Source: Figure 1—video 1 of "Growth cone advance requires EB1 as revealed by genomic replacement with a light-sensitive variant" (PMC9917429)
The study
The authors edit the gene for EB1, a protein that binds growing microtubule plus ends, in human induced pluripotent stem cells (i3N hiPSCs). A blue light-sensitive LOV2/Zdk1 module is inserted between its N-terminal microtubule-binding half and its C-terminal half, which recruits other proteins. The halves are joined in the dark and are designed to separate in blue light (π-EB1). They use this to study EB1 in stem cells and in neurons made from them.

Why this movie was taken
To follow microtubule growth in undifferentiated, edited π-EB1 stem cells. The cells transiently express EB1N-mScarlet-LOV2 (shown in grey), a red-tagged microtubule-binding half meant to mark growing microtubule ends with or without blue light. Two panels show the same field: left, before blue light ("Dark"); right, during blue light ("Light"). The printed clock, in the left panel, runs from 0.0 to 29.4 s; about 60 distinct frames suggest roughly 0.5 s per frame. It presumably applies to both panels. Scale bar 10 µm.

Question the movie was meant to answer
How do the labelled microtubule ends look and move in the dark and in blue light, and do the two conditions differ?

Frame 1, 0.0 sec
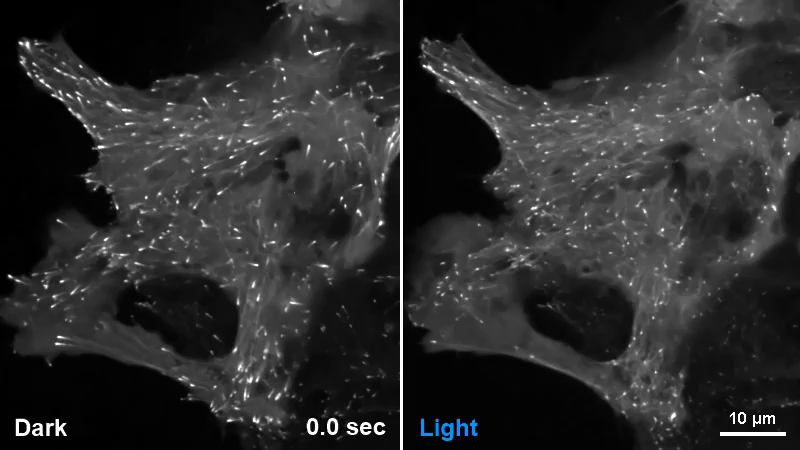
These stem cells are extending many microtubules at once, and EB1 marks the ends that are growing. From other work, EB1's N-terminal half recognizes a nucleotide-dependent tubulin state in the recently assembled lattice. As that lattice matures, binding sites are lost, leaving a comet that is brightest near the tip and fades behind it. Comet length therefore reflects both growth speed and how long the binding sites last. EB1's C-terminal half recruits partners that influence growth, capture and stability. In π-EB1, blue light should release that half while the microtubule-binding half stays on the ends, so the experiment asks what growth looks like without the recruited partners.

In the dark, EB1N-mScarlet-LOV2 forms bright, tapered comets over a diffuse, probably largely unbound cytoplasmic pool. Comets align along the narrow protrusions, many with the bright head toward the tip, which suggests outward growth. Dimmer neighbouring cells also carry comets, so they probably just express less reporter.

In light, the ends remain labelled throughout the same cells, as expected if this half binds without its partner half. Many comets look shorter and fainter, which could mean slower growth or a shorter-lived cap, although bleaching or focus could also dim them. A single frame cannot give growth speed.

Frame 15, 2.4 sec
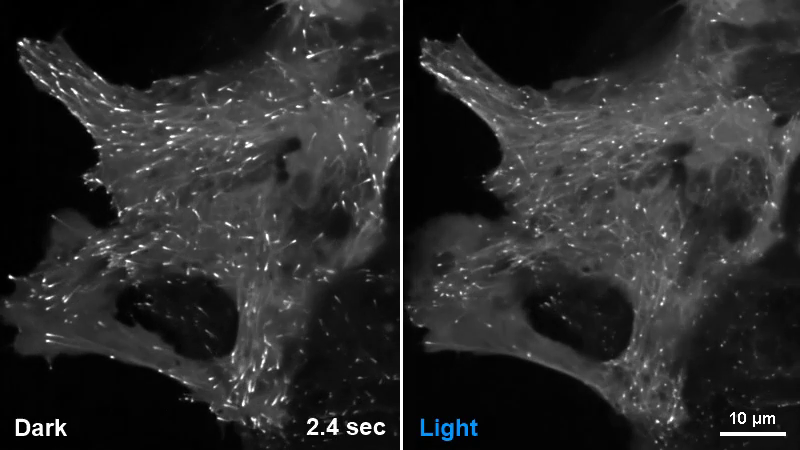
Microtubules keep growing in the dark. The comets advance head-first, and those I can follow in the narrow protrusions move about 1 µm in 2.4 s. That is roughly 0.4-0.5 µm/s, plausible for growth in cultured cells, and it supports the earlier reading that most grow toward the protrusion tips. Their tails persist as they move, so tubulin addition probably keeps pace with loss of EB1 sites behind the tip.

In blue light, the compact ends are also moving, so they are growing microtubules, but they are slow: those that advance steadily do so at about 0.2 µm/s, roughly half the typical dark speed of about 0.4 µm/s. Slower tubulin addition with the same rate of site loss would leave a shorter EB1 zone, which fits their small size. The ends do not shrink measurably between 0.0 and 2.4 s, so the light state was already largely in place when this recording began. Faint filaments between the ends gain only slightly in contrast. Similar filaments can be made out between the dark comets, so this does not show that EB1N-mScarlet-LOV2 has moved from tips to older lattice. The cells keep their shape.

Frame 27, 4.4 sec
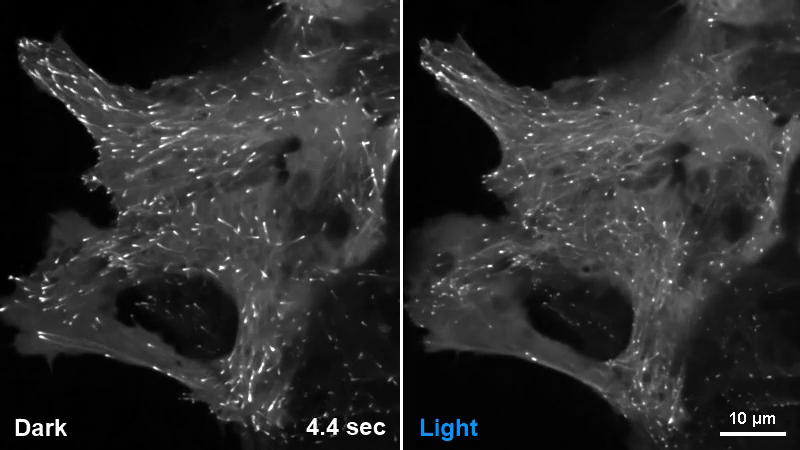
In the dark, microtubules keep polymerizing steadily. Two parallel comets near the end of the lower-left protrusion advance about 1.2 µm in 2 s, roughly 0.6 µm/s and slightly above the earlier estimate. They keep long tails as they move, so tubulin addition at the tip still appears to balance the loss of EB1 sites behind. Neighbouring comets in the protrusion also head outward. Across the upper part of the broad cell body most ends run the same way, toward the concave left margin, whereas those nearer the centre and right point in several directions. Outward growth is therefore more than a feature of the protrusions, though it is not a rule everywhere.

In blue light, ends remain compact and keep advancing at about 0.2 µm/s, with little change from 2.4 s. The slow growth is therefore sustained rather than a passing pause. The faint filaments persist without a clear further change. The ends' persistence shows that EB1N still finds end-binding sites. Slower growth can account for a smaller binding zone, although faster site loss or weaker preference for tips could add to it.

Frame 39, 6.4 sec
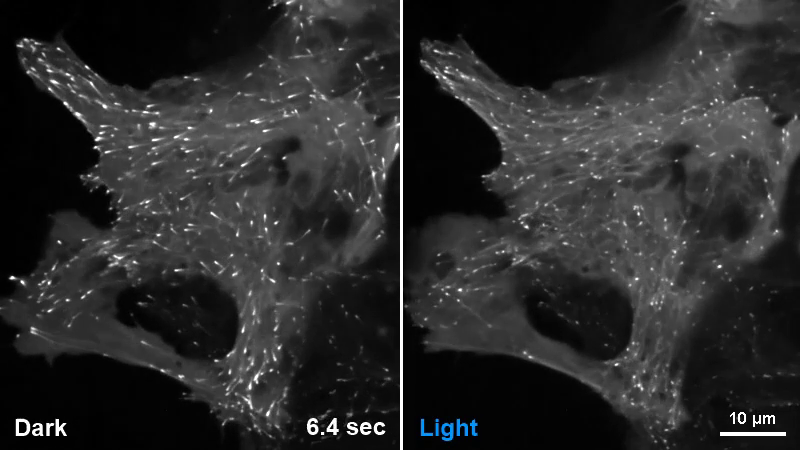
Dark-grown microtubules keep elongating at a similar pace. A comet along the lower edge of the lower-left cell and the two parallel comets ahead of it each advance about 1.1 µm in 2 s, or 0.5-0.6 µm/s. The parallel pair draws closer together as it nears the cell margin, but both ends are still advancing at the end of the interval and keep long tails. Another end just ahead of them on the same lower edge behaves differently: it almost stops and its comet dims strongly by 6.4 s. If tubulin addition slows there while existing EB1 sites keep maturing, the comet should fade in this way, though tilting out of focus could also dim it. Since its neighbours keep growing, the change looks local.

In blue light, EB1N-mScarlet-LOV2 still marks compact ends that creep forward at about 0.2 µm/s, about half the dark speed. In the upper protrusion they still head mainly toward its tip, so microtubule polarity is retained while growth is slow. Faint filaments, including curved ones in the cell body, remain visible without a clear rise. The moving ends suggest that end recognition does not require the C-terminal half, if it has been released as designed.

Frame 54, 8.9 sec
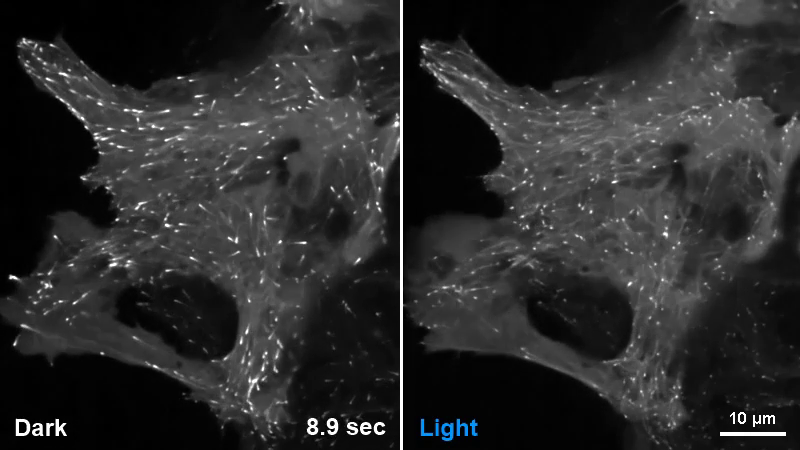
Microtubules in the dark keep adding tubulin throughout the cells, and their EB1N-mScarlet-LOV2 comets stay long-tailed as they advance. One comet at the base of the upper protrusion grows roughly 1 µm toward the upper cell edge in 2.5 s, about 0.4 µm/s and within the earlier range.

The parallel pair near the lower-left margin continues outward by about 1.3 µm in 2.5 s, near 0.5 µm/s. The two paths draw together, so by 8.4-8.9 s their heads overlap as one bright comet with a long tail. They have not stalled; two microtubules are growing to nearly the same point, perhaps along a shared path. Separately, an end that appeared at the margin just ahead grows down along the cell edge, showing that some microtubules turn and follow the boundary rather than stop on reaching it.

In blue light, compact ends keep moving at about 0.2 µm/s, still about half the dark pace, and faint filaments persist with no consistent increase. The slow-growth state looks steady. Many ends are still labelled, so the main effect is on how each end grows rather than a loss of growing ends.

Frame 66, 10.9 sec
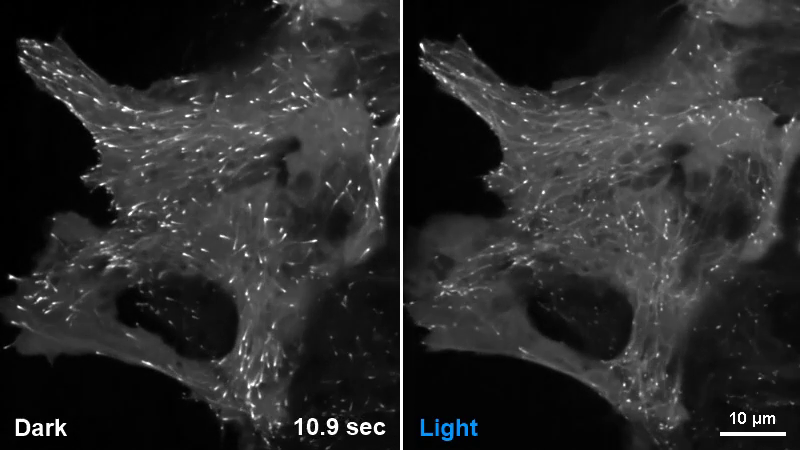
Microtubules in the dark are growing fast through a thin, dim area in the right-hand part of the cells, where sparse ends make the kinetics easier to read. One isolated end advances about 1.5 µm in 2 s, roughly 0.7-0.8 µm/s and above the earlier 0.4-0.6 µm/s, without a visible stop. Neighbouring ends grow in other directions, some on crossing paths.

That isolated comet keeps a visible tail of about 2.5-3 µm, so some EB1N-mScarlet-LOV2 sites stay detectably occupied for roughly 3-4 s. Individual EB1 molecules probably exchange much faster, as in other systems, so the tail reports the lifetime of the lattice state.

At the lower-left margin, the end that had followed the cell edge now leads into a slender projection and sits at its tip, about 2 µm beyond the former outline. The growing microtubule may be pushing the membrane out, or entering a projection formed by other forces; the frames cannot separate these. The converged pair beside it also reaches the margin, and one end there dims as another continues.

In blue light, compact ends advance at about 0.2 µm/s. If sites last as long as in the dark, growth at half speed should give comets about half as long, broadly what is seen.

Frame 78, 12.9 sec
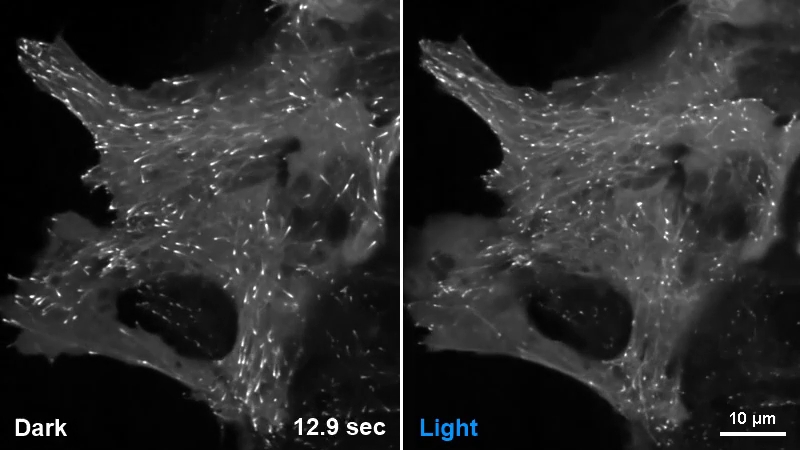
Individual microtubules in the dark are changing pace independently, while growth across the cell continues. The isolated comet near the border with the dim neighbour, the fast one I just measured, advances only about 0.6 µm in 2 s, mostly in the first second. Its tail shortens from nearly 3 µm to about 1 µm and then its head dims. This is what a stalling end should do: the older EB1 sites mature while few new ones are added. The loss takes about 1-2 s, consistent with a site lifetime of seconds, though tilting out of focus could contribute. I see no shrinkage. A nearby comet growing toward the dim right-hand area covers about 1.3 µm, or 0.6-0.7 µm/s, and keeps its tail, so the slowdown is local.

The end in the slender lower-left projection also loses its comet, and by 12.9 s the projection has begun to shorten. Loss of growth may have removed a support from within, but the order is too close to assign cause.

In blue light, EB1N-mScarlet-LOV2 ends still creep forward, typically at about 0.2 µm/s. They resemble slowly growing rather than stalled ends: they are small, but they persist and move.

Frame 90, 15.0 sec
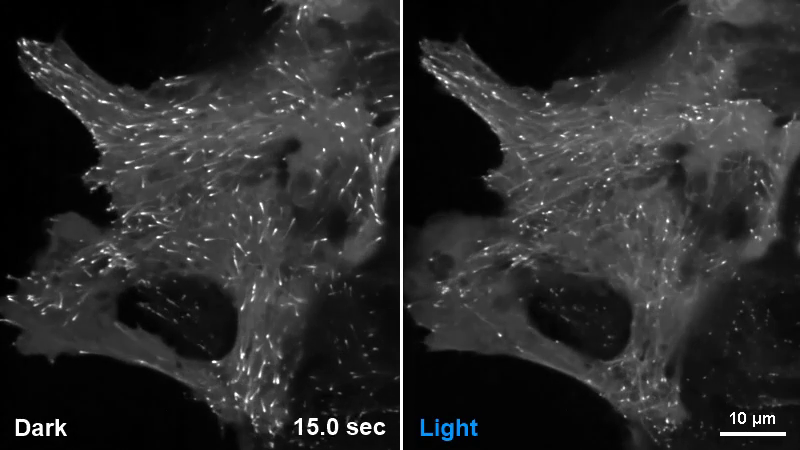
Dark microtubules keep growing at a steady pace, and the cell body sends them in opposing directions. Where the lower protrusion joins the cell body, one end grows up into the body by about 1.2 µm in 2.1 s, roughly 0.6 µm/s, with its tail trailing below. Close by, other comets have their heads pointing down into the protrusion. Such mixed polarity probably means that microtubules reach this junction from more than one origin, although no nucleation site can be identified. In the middle of the cell body, another end advances about 1.5-1.8 µm toward the left margin, nearer 0.8 µm/s. These comets keep tails of about 2-2.5 µm, which again gives an occupied-site lifetime of about 3-4 s and supports the earlier estimate.

In blue light, EB1N-mScarlet-LOV2 still marks compact ends that advance at roughly half the dark speed, above faint filaments that show no clear change. New end sites therefore keep forming at a low, steady rate. Slower growth is a direct observation here; whether sites are also lost faster remains open.

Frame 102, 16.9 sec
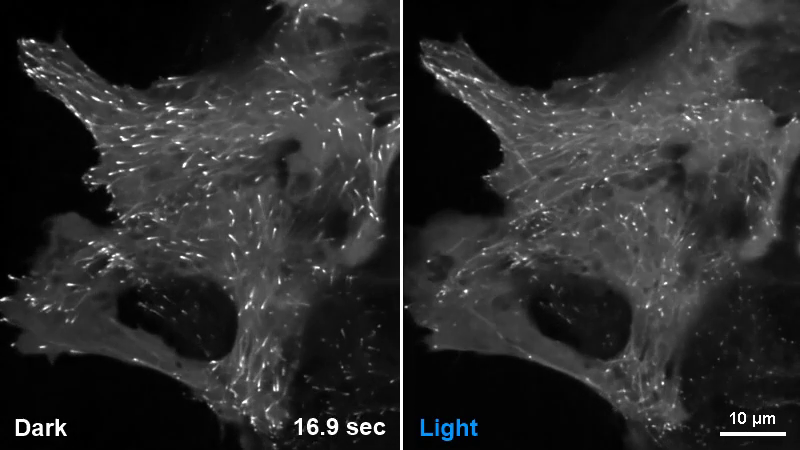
Most dark-grown microtubules keep extending, but one isolated end in the broad cell body probably stops growing. Its EB1N-mScarlet-LOV2 comet barely moves, becomes a thin, dim streak within about 1 s and is no longer distinguishable by 16.9 s. Existing EB1 sites would mature this way without being replaced. This supports the 1-2 s loss seen earlier, and because this end lies away from the margin, meeting the cell edge is not the only possible trigger. Catastrophe would look the same, as would the end tilting out of focus; I see no shrinkage. A faint filament remains where the comet was, so weak lattice labelling is present in the dark too.

Nearby, two ends heading for the concave left margin advance about 1.4 and 1 µm in 1.9 s, or 0.7 and 0.5 µm/s, so tubulin supply is not limiting growth generally.

In blue light, compact ends keep advancing at about 0.2 µm/s over faint filaments whose overall contrast has barely changed. The slow growth persists across the field, unlike the isolated stalls seen in the dark.

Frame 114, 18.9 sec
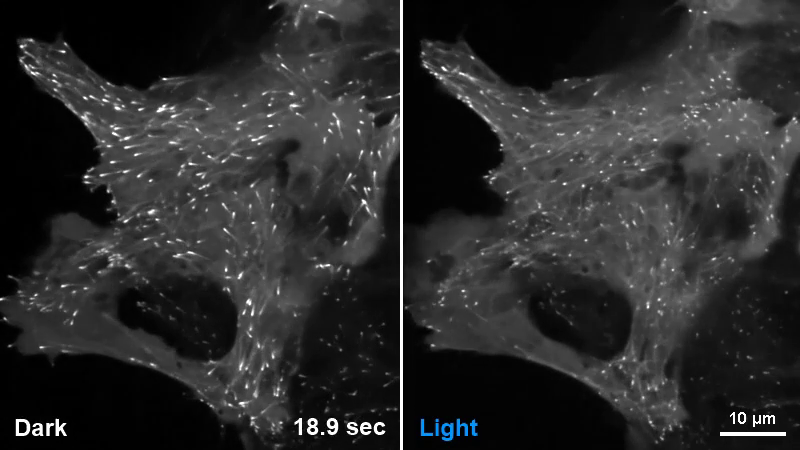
Microtubules in the dark keep growing, including in opposite directions side by side. Where the cell body narrows into the lower protrusion, one end grows down toward the protrusion by about 1.7 µm in 2 s, or 0.8-0.9 µm/s, at a nearly even pace. A few micrometres away, another grows up and away at about 0.5-0.6 µm/s, slowing after the first second but keeping its tail. This strengthens the earlier case for mixed polarity here. Since they share similar cytoplasm, their different speeds probably reflect variation between individual ends rather than local tubulin supply.

In blue light, EB1N-mScarlet-LOV2 still marks compact ends, and they continue at about half the dark speed. Individual filaments come and go from view, but their contrast across the cells is unchanged, so lattice labelling is steady. The persistent, moving ends show that preferred EB1N sites are still being made, only more slowly.

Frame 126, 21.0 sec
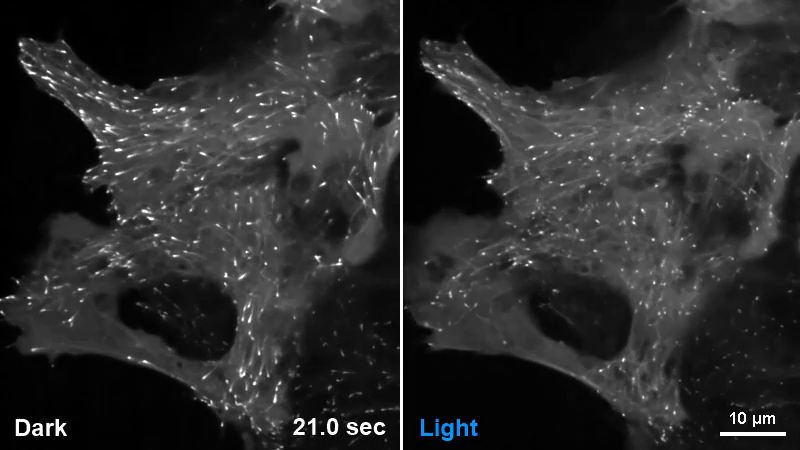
In the dark, microtubules keep growing, and one end shows that a comet can fade without stopping. In the broad part of the cell body, an isolated end advances about 1.5 µm in 2.1 s, roughly 0.7 µm/s, while its comet dims to a thin streak that keeps its tail. A stalling end should shorten from the rear, as earlier ones did, so this one has probably tilted out of focus or lost binding sites across its cap. Dimming alone is therefore weaker evidence for a stall than I implied at 16.9 s. Beside the gap between the cells, two parallel ends grow toward the lower protrusion at about 0.5 µm/s with long tails. The comets within that gap are as dim as those of the weakly expressing neighbour, so part of such a cell probably spreads across it.

In blue light, EB1N-mScarlet-LOV2 still marks compact ends moving at about 0.2 µm/s, with faint filaments at a similar contrast to before. No long comets return, so the conditions that slow growth are still acting.

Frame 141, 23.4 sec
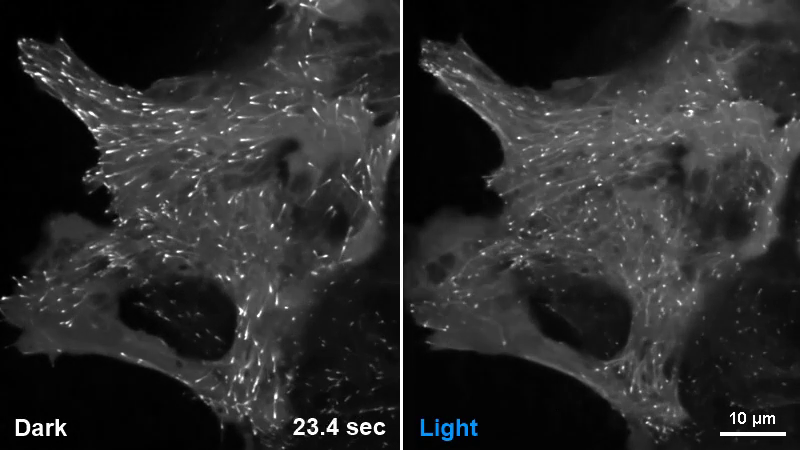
Dark microtubules keep growing, and several converge where the cell body narrows beside the gap between the cells. Two comets with nearly meeting heads advance down into this neck at a pace within the earlier range and keep their tails. The narrow passage probably gathers ends from different parts of the cell body into one outward-directed array, although nearby ends still point other ways.

Below the dim right-hand area, a bright spot opens into two EB1N-mScarlet-LOV2 comets whose heads move apart, one by about 0.7 µm and the other by about 1 µm in 2.4 s. Two microtubules are therefore growing away from nearly the same place. Their paths may have crossed there, or both may have started close together; earlier overlap hides which. What first looks like one lasting, stationary comet is better explained by neighbouring ends that keep growing.

In blue light, compact ends keep advancing at about half the dark speed and faint filaments persist. Some filaments become fainter while others remain clear, favouring local focus or fluctuating weak binding over a cell-wide change.

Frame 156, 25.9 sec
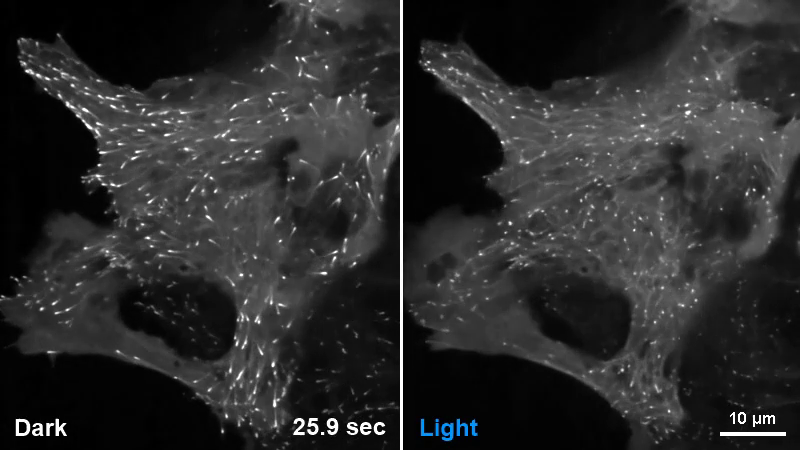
Microtubules in the dark keep growing at different paces over the same few micrometres. Two close ends crossing the dim right-hand area advance by about 1-1.6 µm in 2.5 s, up to 0.6 µm/s, and their heads draw together. Just below, the two ends that had separated differ: one grows on by about 1.6 µm, or 0.65 µm/s, with a strong EB1N-mScarlet-LOV2 comet, while the other dims. On the nearby cell rim, a spot that looks almost fixed for about a second lengthens and separates by 25.9 s into two heads pointing in opposite directions. Crossing ends can therefore imitate a single long-lived, slow end, so spots like this are poor evidence for slow tubulin addition. Ends continue down through the neck beside the gap, sustaining its mainly outward array.

In blue light, EB1N-mScarlet-LOV2 still marks compact ends advancing at about 0.2 µm/s above faint filaments, and no long comets return. Slow growth is therefore maintained without visible recovery during exposure.

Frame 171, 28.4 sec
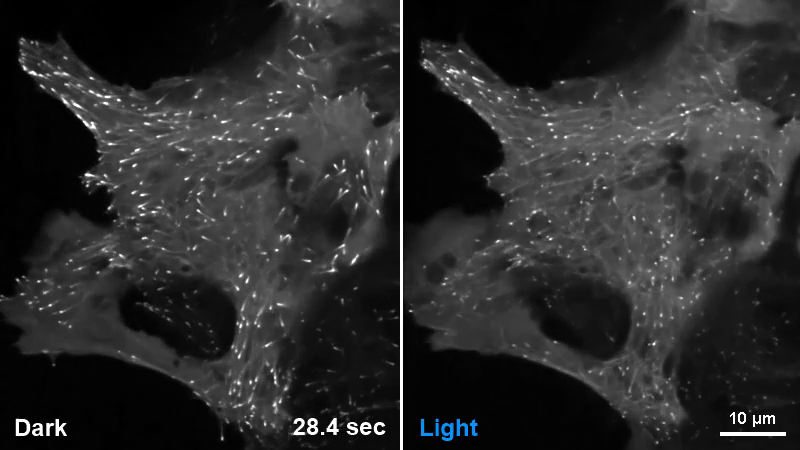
Microtubules in the dark keep growing, and their EB1N-mScarlet-LOV2 caps can overlap where paths meet. To the left of the dim right-hand area, an end with a long tail advances about 1 µm and then, by 28.4 s, lies within 1-2 µm of other bright heads. These are probably separate microtubules crossing, although a single time point cannot exclude new growth from that spot. Several tailed ends now lie along the lower edge of the same area and point different ways. This strengthens the earlier view that ends pass through it on crossing paths.

In blue light, EB1N-mScarlet-LOV2 remains on compact ends moving at about half the dark speed. Filaments across the upper cell body and into the neck look a little clearer, but the overall gain is only a few per cent, too small to separate from focus. The contrast between faster, long-tailed dark comets and slower, compact light-exposed ends is maintained.

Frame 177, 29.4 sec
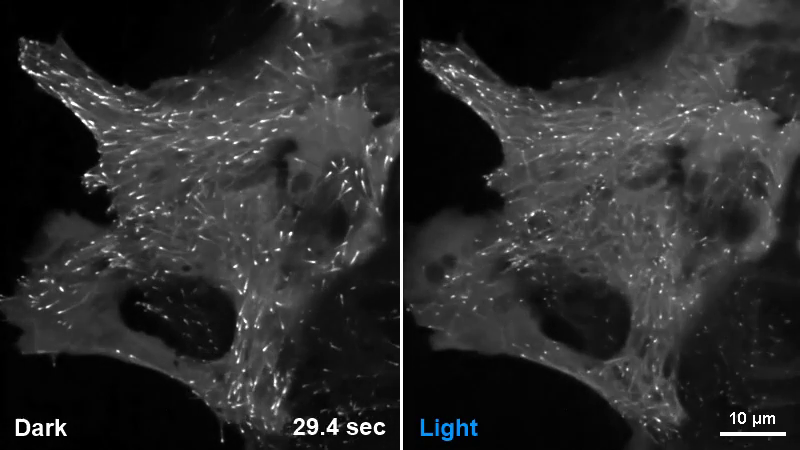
Microtubules in the dark are still growing at the end of the movie, and the close heads left of the dim right-hand area now resolve into two ends about 1 µm apart. This supports separate microtubules passing close together, as I suggested at 28.4 s. At the top of the neck beside the gap between the cells, two other tailed ends converge until their heads nearly meet, repeating the pattern at 23.4 s. The neck probably keeps funnelling ends from different parts of the cell body into its mainly outward array.

In blue light, EB1N-mScarlet-LOV2 stays on compact ends, while filaments in the upper cell body become less distinct within 1 s. Filament contrast dips slightly in the dark panel too, so this is not a light-specific change in lattice binding. The conditions differ clearly in how ends grow: fast ends with long caps in the dark, ends at about half that speed with small caps in light. End recognition survives. Slower growth fits the smaller caps, while some faster site loss or weaker end preference could contribute.

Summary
Microtubules in these stem cells grow by adding tubulin at their plus ends. From other work, EB1's N-terminal half binds the newly assembled lattice and loses its sites as that lattice matures, so comet length scales with growth speed in interphase cells [PMC13322201]. In the dark, EB1N-mScarlet-LOV2 forms tapered comets from 0.0 to 29.4 s. Steadily advancing ends have a median speed of about 0.38 µm/s, most between 0.2 and 0.6, the fastest near 0.8-0.9. A typical comet falls to a tenth of its tip signal about 1 µm behind the tip, or about 3 s of growth; individual tails reach 2-3 µm. Some ends slow and lose their comets (for example 12.9 and 16.9 s), as expected if sites mature without replacement, although focus loss can look similar.

In blue light, ends are already shorter and fainter at 0.0 s and change little afterwards. They grow steadily but slowly, with a median near 0.2 µm/s, about half the dark speed throughout. Faint filaments are visible in both conditions with similar contrast. Light-panel contrast declines by about 9% over 30 s, probably mostly bleaching. Cell outlines change little, apart from a slender comet-tipped projection in the dark that extends and then shortens (about 10-14 s).

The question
The movie answers this clearly for both appearance and movement. Labelled ends persist with and without blue light, so the N-terminal half marks growing ends in both, as designed. In the dark they are long, bright comets; in light they are compact dots advancing about half as fast. Ends in the protrusions still grow mainly outward, so polarity is retained.

Slower growth probably explains most of the shortening: dark ends that happen to grow at 0.18-0.25 µm/s also carry short comets, only slightly longer than light-exposed ends at that speed. The small remainder could reflect faster site loss or weaker end preference, but is close to the optical limit. In another movie of this study, the labelled C-terminal half leaves neuronal microtubule ends within about 0.6 s of blue light, consistent with the difference already being present here. One field, without a light-insensitive control or recovery, cannot prove that losing this half causes the slowing.

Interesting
1. Growth continues at about half speed in light. Losing partners recruited by the C-terminal half may remove growth-promoting factors from the tip, or separation may change EB1N itself: dimerization is not essential for tip tracking but is needed for partner binding [PMC3765442]. I am confident of the slowing, not its cause. Test with a light-insensitive EB1 control, recovery in darkness, and labelled tubulin and partners.

2. Neighbouring dark ends grow at different speeds, and some fade within 1-2 s away from the cell margin. This could reflect pauses, catastrophes or local regulation. I am confident of the variation, but less of stalling because focus and crossing ends can mimic changes. Test with volumetric imaging and labelled tubulin to see shrinkage.

3. The array is strongly outward over most of the field. About 95% of dark tracks in the upper and lower protrusions head outward, and most in the upper cell body run toward the concave margin; directions mix toward the centre and right. A source in the right-hand part plus local nucleation could give this pattern. I am confident of the bias, not of the sources. Test with centrosome and Golgi markers, and regrowth after microtubule depolymerization.

